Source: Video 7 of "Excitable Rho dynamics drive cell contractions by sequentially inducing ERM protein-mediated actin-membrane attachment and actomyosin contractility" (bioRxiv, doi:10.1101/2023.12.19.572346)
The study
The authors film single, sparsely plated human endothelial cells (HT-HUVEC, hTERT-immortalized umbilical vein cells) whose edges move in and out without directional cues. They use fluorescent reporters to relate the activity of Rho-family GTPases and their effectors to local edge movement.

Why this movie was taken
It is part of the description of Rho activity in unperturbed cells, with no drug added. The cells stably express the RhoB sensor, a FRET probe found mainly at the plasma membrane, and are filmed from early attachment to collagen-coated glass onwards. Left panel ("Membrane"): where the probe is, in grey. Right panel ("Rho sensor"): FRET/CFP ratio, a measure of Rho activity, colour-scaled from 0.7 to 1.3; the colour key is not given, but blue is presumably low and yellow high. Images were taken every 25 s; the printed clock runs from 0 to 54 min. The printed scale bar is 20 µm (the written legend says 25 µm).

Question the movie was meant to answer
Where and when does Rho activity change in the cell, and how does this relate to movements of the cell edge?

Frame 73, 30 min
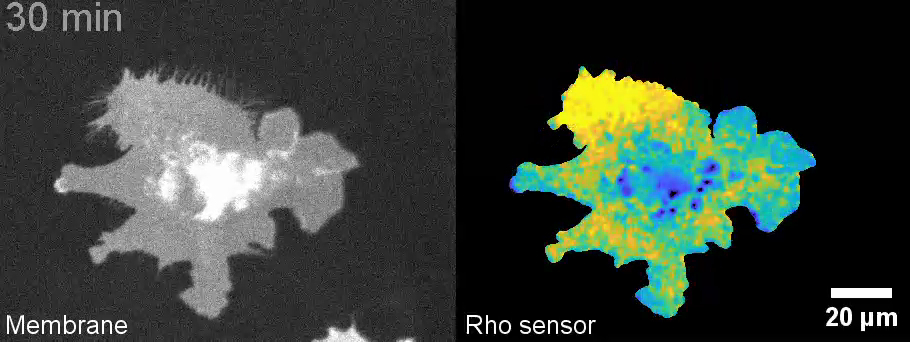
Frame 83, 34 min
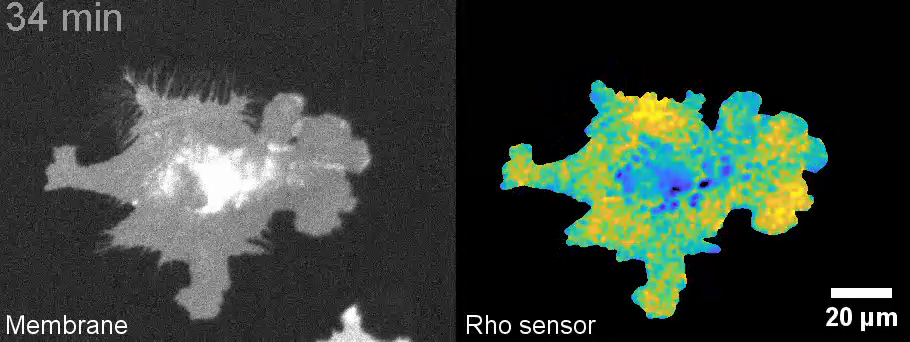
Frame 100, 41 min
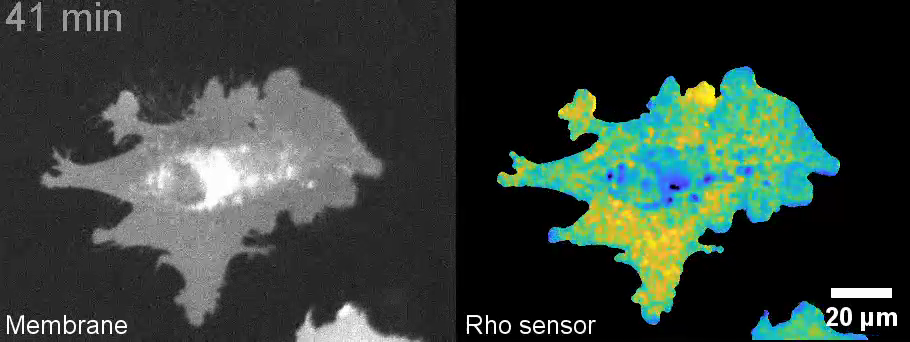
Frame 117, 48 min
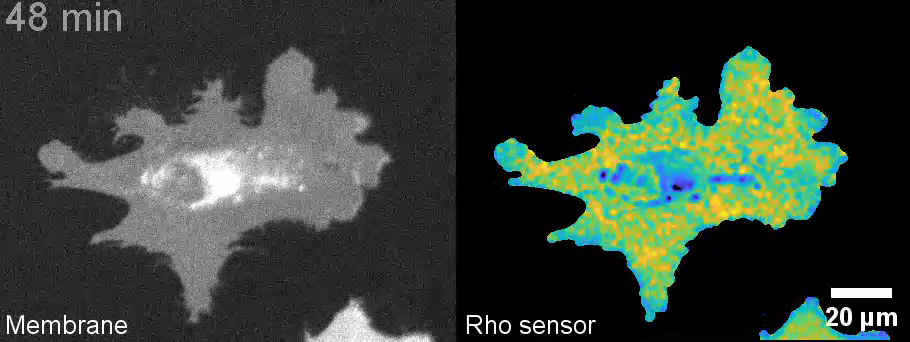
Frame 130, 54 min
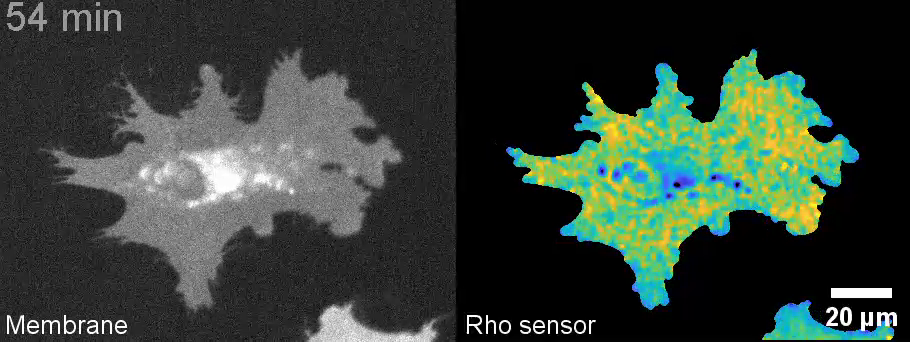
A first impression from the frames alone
One arm tip fires twice, about 15 min apart, with loss of its foot each time and regrowth between. The tip turns high at about 34-36 min and shrivels to forked spikes by 38 min. It regrows as a low-Rho foot by 44-47 min, is high again at about 50-52 min and shrivels by 54 min. This is the clearest repeated cycle at a single site. Inference: a local relaxation oscillator, with regrowth under low Rho resetting the site. Two cycles cannot establish a period.

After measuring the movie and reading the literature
One cell arm pulses and shrinks twice
The tip of one thin arm of a spreading blood-vessel cell switched on the contraction signal Rho twice, about 16 minutes apart, shrinking each time and regrowing between, which is a further example of the repeated signalling that the paper already describes rather than evidence for a clock in the tip.

No test here can establish a period: the arm gives two pulses and so one interval, and nothing perturbs it. What follows is one arm of one cell.

The observation holds. The left-hand tip spreads with low Rho, turns high, shrinks to spikes, spreads again with low Rho, turns high again and shrinks. Measured at the tip, the ratio peaks at 35.8 and 51.7 min (1.20 and 1.16), with a trough near 0.97. Tip area peaks at 34.2 and 47.9 min, so 2 of 2 pulses span the switch from growth to shrinkage. A flat cell mean, steady membrane signal, little saturation and no repeated frames argue against an artefact.

Three details change. The first shrinkage removes 38% of the tip and lasts until 43 min. The second is cut off by the end of the movie. The second foot grows from the arm's flank behind the old spikes, so the "single site" is approximate.

The local oscillator remains untested. I first thought that the two pulses took different routes, but a check with more thresholds and a longer window removed that: the shaft was already raised before pulse 1, and an outward order appears for both pulses, more clearly for the second. This base-to-tip order also occurs in 3 of 3 events at one corner of Video 8, and it is what the paper describes. It suggests that the tip is not isolated, but the front is shallow.

Regularity evidence is mixed. Edge sectors of this movie show no autocorrelation side-lobe beyond a noise model, while the paper's oscillatory cell, Video 8, does. Against my reading, interval spread in three of four movies is a little smaller than the noise model gives, although sectors share events.

Recurrence is common: 3 of 3 other untreated Rho-sensor cells show sectors with two or more pulses. In one ROCK-inhibited cell, pulsing is lower but not absent; that movie's frame interval and colour scale differ.

The paper reports averaged pulses, interior-to-edge spread, repeated pulses at one edge window (Fig 3i) and a film called oscillatory with repeated protrusion-retraction cycles. It does not plot this arm in the figures I viewed (Figs 1-4, Supplementary Fig 2). Similar systems are published in other cells. This is a real, clean, but ordinary further case. What is left as new is only its timing.

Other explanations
1. Autonomous relaxation oscillator at the tip (about 12%). For: the cycle order, seen 2 times here and 3 times at one Video 8 corner with similar gaps (18.4, 19.1 min). Interval CVs in Videos 7, 4 and 9 lie below the AR1 surrogate 5% limit (0.28 against 0.30; 0.36 against 0.42; 0.32 against 0.38), a hint of regularity that goes against my reading. It is weak: the surrogates have shorter mean intervals, and sectors share events. Against: one interval only; the second foot has a different origin; activity reaches the tip from the base; no autocorrelation side-lobe at 10-23 min in Video 7 (-0.09; null 5-95% -0.19 to 0.13), although the same measure exceeds the null in Video 8, the paper's oscillatory example (0.11; null 95% 0.08).

2. Ratio follows cell shape (about 5%). For: ratio and shrinkage coincide. Against: pulse 1 rises while area still grows, membrane signal is steady, and the probe shows little localization bias.

3. Chance pairing of two independent pulses (about 3%). Cannot be excluded with one interval; overlaps with the best account.

4. Bleaching, focus or display artefact: below 1%.

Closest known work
Nearest: the source preprint 10.1101/2023.12.19.572346 (opened) and its published form PMC11378911 (opened, keyword passages). Same: cells, sensor, repeated Rho pulses with protrusion-retraction cycles, interior-to-edge spread, excitability. Left as new: only the timing of one further two-pulse example at this arm.
- PMC10724141 (opened, passages), A431 cells: Rac then Rho in protrusion-retraction cycles, excitable or oscillatory dynamics discussed. Differs: cell type and sensors.
- PMC7710677 (opened, passages), U2OS: GEF-H1-dependent Rho pulse oscillations, with CV of interpeak intervals. Differs: small membrane regions, raised GEF-H1.
- PMC7380942 (opened, passages): RhoA-Rac1 oscillations modelled as driving protrusion-retraction cycles, waves from leading edge to rear. Differs: direction and setting.
- PMC8942371, PMC4766498 (title and abstract opening only): RhoA around protrusions and retractions.

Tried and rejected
- My own earlier claim that the two pulses reached the tip by different routes (pulse 1 confined to the foot, pulse 2 from the shaft). It rested on one threshold (1.06). With a longer window, the shaft was already at 1.05-1.11 from 25 to 32 min, before pulse 1, and lower thresholds give an outward order for pulse 1 too. Remaining difference: the shaft near the foot dipped to about 1.03-1.05 during pulse 1 but stayed at 1.11-1.12 in pulse 2. Withdrawn as a finding.
- My claim of no repeated pulses under ROCK inhibition, made by eye: narrowed after counting.
- Uniform-random null for regularity: rejected, because sectors share events; replaced by AR1 surrogates, whose results are mixed.
- First Video 8 band measurement missed the corner because of a wrong crop; repeated correctly.
- Old parula palette: worse colour match (26.6 against 13.9).
- Cell-wide drift or bleaching: rejected.
- Positive correlation at 5 min lag (0.78): expected from two cycles, not interpreted.

